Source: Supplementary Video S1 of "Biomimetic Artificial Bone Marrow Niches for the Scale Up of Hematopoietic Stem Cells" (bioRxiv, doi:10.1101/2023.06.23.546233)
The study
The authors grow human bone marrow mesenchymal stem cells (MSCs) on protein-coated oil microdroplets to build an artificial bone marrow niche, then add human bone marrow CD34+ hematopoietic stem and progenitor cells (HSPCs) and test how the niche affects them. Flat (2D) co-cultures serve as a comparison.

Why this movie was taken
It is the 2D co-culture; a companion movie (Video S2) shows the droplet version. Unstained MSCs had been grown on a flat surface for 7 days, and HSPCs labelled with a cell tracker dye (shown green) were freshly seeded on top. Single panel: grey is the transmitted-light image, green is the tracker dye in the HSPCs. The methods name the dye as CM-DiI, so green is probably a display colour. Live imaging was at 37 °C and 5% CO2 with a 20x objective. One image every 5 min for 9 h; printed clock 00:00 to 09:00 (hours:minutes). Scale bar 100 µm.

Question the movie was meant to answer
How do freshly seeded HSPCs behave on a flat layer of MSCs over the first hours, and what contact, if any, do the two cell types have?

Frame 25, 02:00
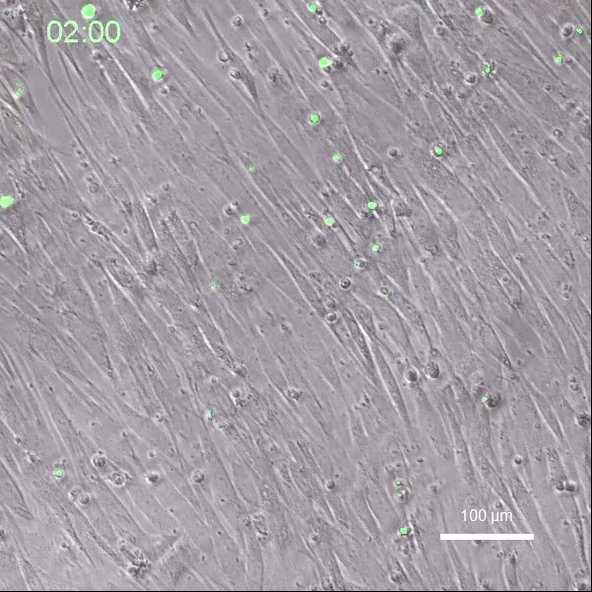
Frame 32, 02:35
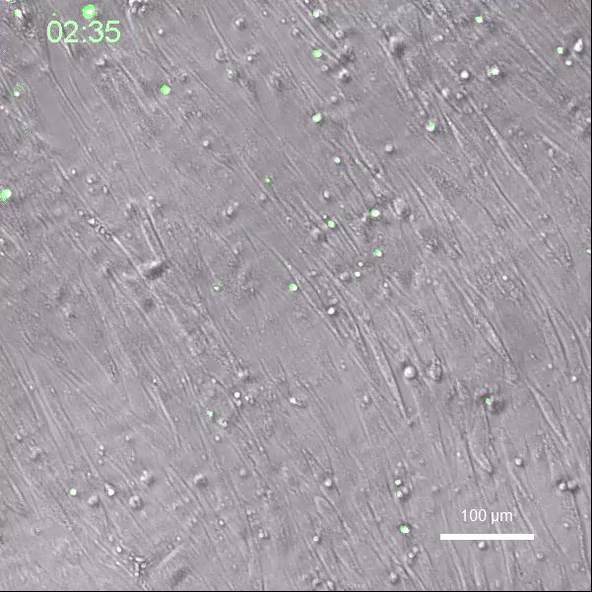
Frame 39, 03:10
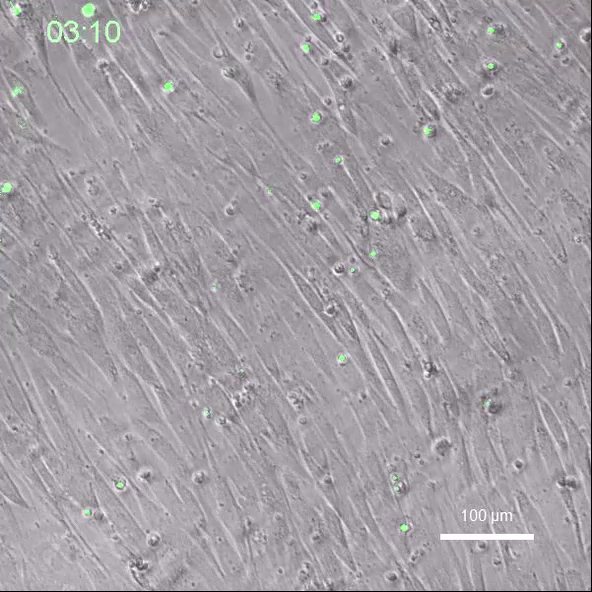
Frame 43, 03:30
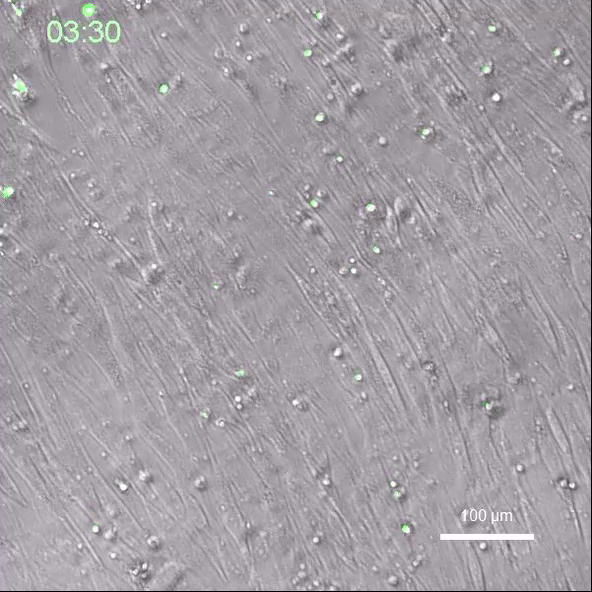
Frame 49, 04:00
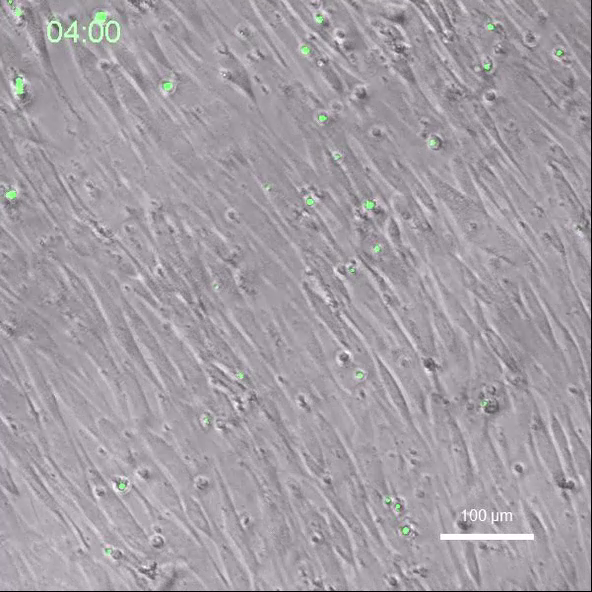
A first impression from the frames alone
One HSPC seems to make two fast runs separated by a hold of about four hours. Seen: the late mover of 01:40-02:00 and the runner of 06:50-07:40 look like the same cell. From 02:35 to about 06:50 the sheets show one labelled cell right of the clock that shifts only slightly between samples. Both runs peak near 6-7 µm/min and head from upper left toward lower right. The notes treated them separately. Inference: if identity holds, the motile state is something a cell can re-enter after hours of being held, rather than leftover settling or first attachment. That favours intermittent adhesion or contractility switching over fixed 'mover' and 'holder' subsets, though a mover subset with long pauses also fits. The cell looks round throughout, so rolling after detachment remains possible.

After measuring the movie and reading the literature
One blood progenitor ran, parked hours, ran again
One dye-labelled blood progenitor, of 32 tracks assessed, moved quickly over marrow stromal cells, stayed nearly still for about four and a half hours, then moved about 170 micrometres in 45 minutes, but the movie cannot show whether it crawled or was carried.

What cannot be decided comes first: whether the cell crawled. That needs faster imaging with a membrane marker, beads or dead cells as a drift control, and integrin or myosin blockade. None exists here, and some evidence points against crawling.

What is seen is one cell. Of 32 labelled tracks long enough to assess, one shows a fast run, a park of hours and a second fast run. It enters at the top edge at 01:40, slows to about 0.5 µm/min by 02:10, and parks. Its nearest labelled neighbour is then normally about 50-140 px away while its steps are at most about 10 px, so there is no opening for a swap. From 02:30 to 06:50 it shifts by only 14.6 µm net, with small back-and-forth steps. At 06:55 it leaves, peaks at 7.1 and again at 6.7 µm/min, covers about 170 µm and stops beside the central cluster by 07:40. The first run peaked at 6.8. Stage motion is excluded: 27 other tracks moved a median of 1.2 µm during the first long steps.

For crawling: the path bends, first crossing the MSC grain and then turning down along it, and neighbours do not move with it. Against: the cell is nearly round, with slight elongation only at 07:20-07:30, whereas published migrating HSPCs on MSCs are elongated (PMC4620509). It seems off the common focal plane at 07:00-07:05, though that index is noisy. Most strikingly, all four clear runners, and 26 of 29 fast steps in all tracks, go down-right. Tilt, convection or a chemical gradient could each give that. Slower net drifts are mixed (12 of 20 down-right), which speaks against a uniform push on every cell. Rolling after release stays open.

So the observation stands, while re-entry into a motile state is only partly supported, and adhesion or contractility switching is untested. A second cell parks about two hours, runs and parks, but gives no second run. None of 12 tracks in Video S2 shows a clean hours-long park between fast runs.

The preprint passages, supplement legend and Figure 5 contain no tracking. Single CD34+ cells on MSC-derived matrix were already seen to migrate, rest and migrate again within 25 minutes (PMC5451425). What is left as new is the length of the pause, on live MSCs soon after seeding, in a single cell.

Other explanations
1) Release, then rolling or drift on tilt or slow convection, then re-attachment: about 38%. For: near-round shape; all 4 clear runners go down-right; signal relative to other cells is log2 +1.31 and +0.91 at frames 85-86 against a park range of -0.58 to +0.77, area 1.59 times normal at frame 86; detected labelled spots rise from 17 to 33 over the movie, so late settling of loose cells is possible. Against: curved path; other cells still; slower net drifts are mixed (12 of 20 tracks with net shift over 15 µm lie in the down-right quadrant, 8 do not); normal focus in the later 6.7 µm/min steps. The focus index is noisy: it reads +0.77 and +0.75 in two parked frames and +1.03 at frame 92 when nearly stopped.
2) Carried by an MSC or unlabelled cell: about 10%. It touches a dark MSC tip at 07:10, but that body stays.
3) Identity swap: under 2%; tracking gives no opening.
4) Stage or focus jump: excluded by size.
5) Fixed mover subset with long pauses: cannot be separated from state switching with one case. It is an alternative about cell types and can hold together with the active reading.

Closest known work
Nearest: PMC5451425 (passages read): human CD34+ cells on decellularised MSC matrix go migrating -> resting -> migrating in single cells within 25 min; mean velocity 0.038 µm/s (about 2.3 µm/min); blocking integrin αVβ3 slows them. Same: one cell re-enters motility. Left as new here: live MSCs, freshly seeded cells, and a pause of hours, in one cell; and unlike that paper, no polarised shape is resolved.
PMC4620509 (passages read): human HSPCs tracked on MSCs; round cells non-migrating, elongated cells migrating. This speaks against reading the near-round runner as a crawler.
PMC4649139 (passages read): intravital; most stem-enriched cells stop by day 4, with a larger motile group at day 6; population level.
PMC9926842 (passages read): MSC migrasomes attract and retain CD34+ cells through CXCR4-SDF-1.
PMC6631836 (passages read): CD34+ migration in 3D at day scale.
PMC9346000, PMC2816998, PMC5380331: search listings only, not opened.

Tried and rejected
Identity swap: rejected by every-frame tracking. Stage/focus jump: too small. Emergence of the runner from the bright neighbour at the top edge: neighbour keeps a similar size and signal apart from edge clipping, so no division or fragment is supported. Field-wide flow surge: other labelled cells still. Unlabelled spots: 70 displaced of 2106 tested, mostly along the grain with a down-right excess (23 in the 45-90 degree bin, 11 in the opposite one); this leans towards the passive rival, but the matching was not validated on a known mover, so the low count in frames 80-95 is weak as well. Automatic listing also flags edge tracks (49, 53, 64) as movers; they lie in crowded edges, may be mislinks and are not counted as clear runners. Leading-edge shape: resolution too low.

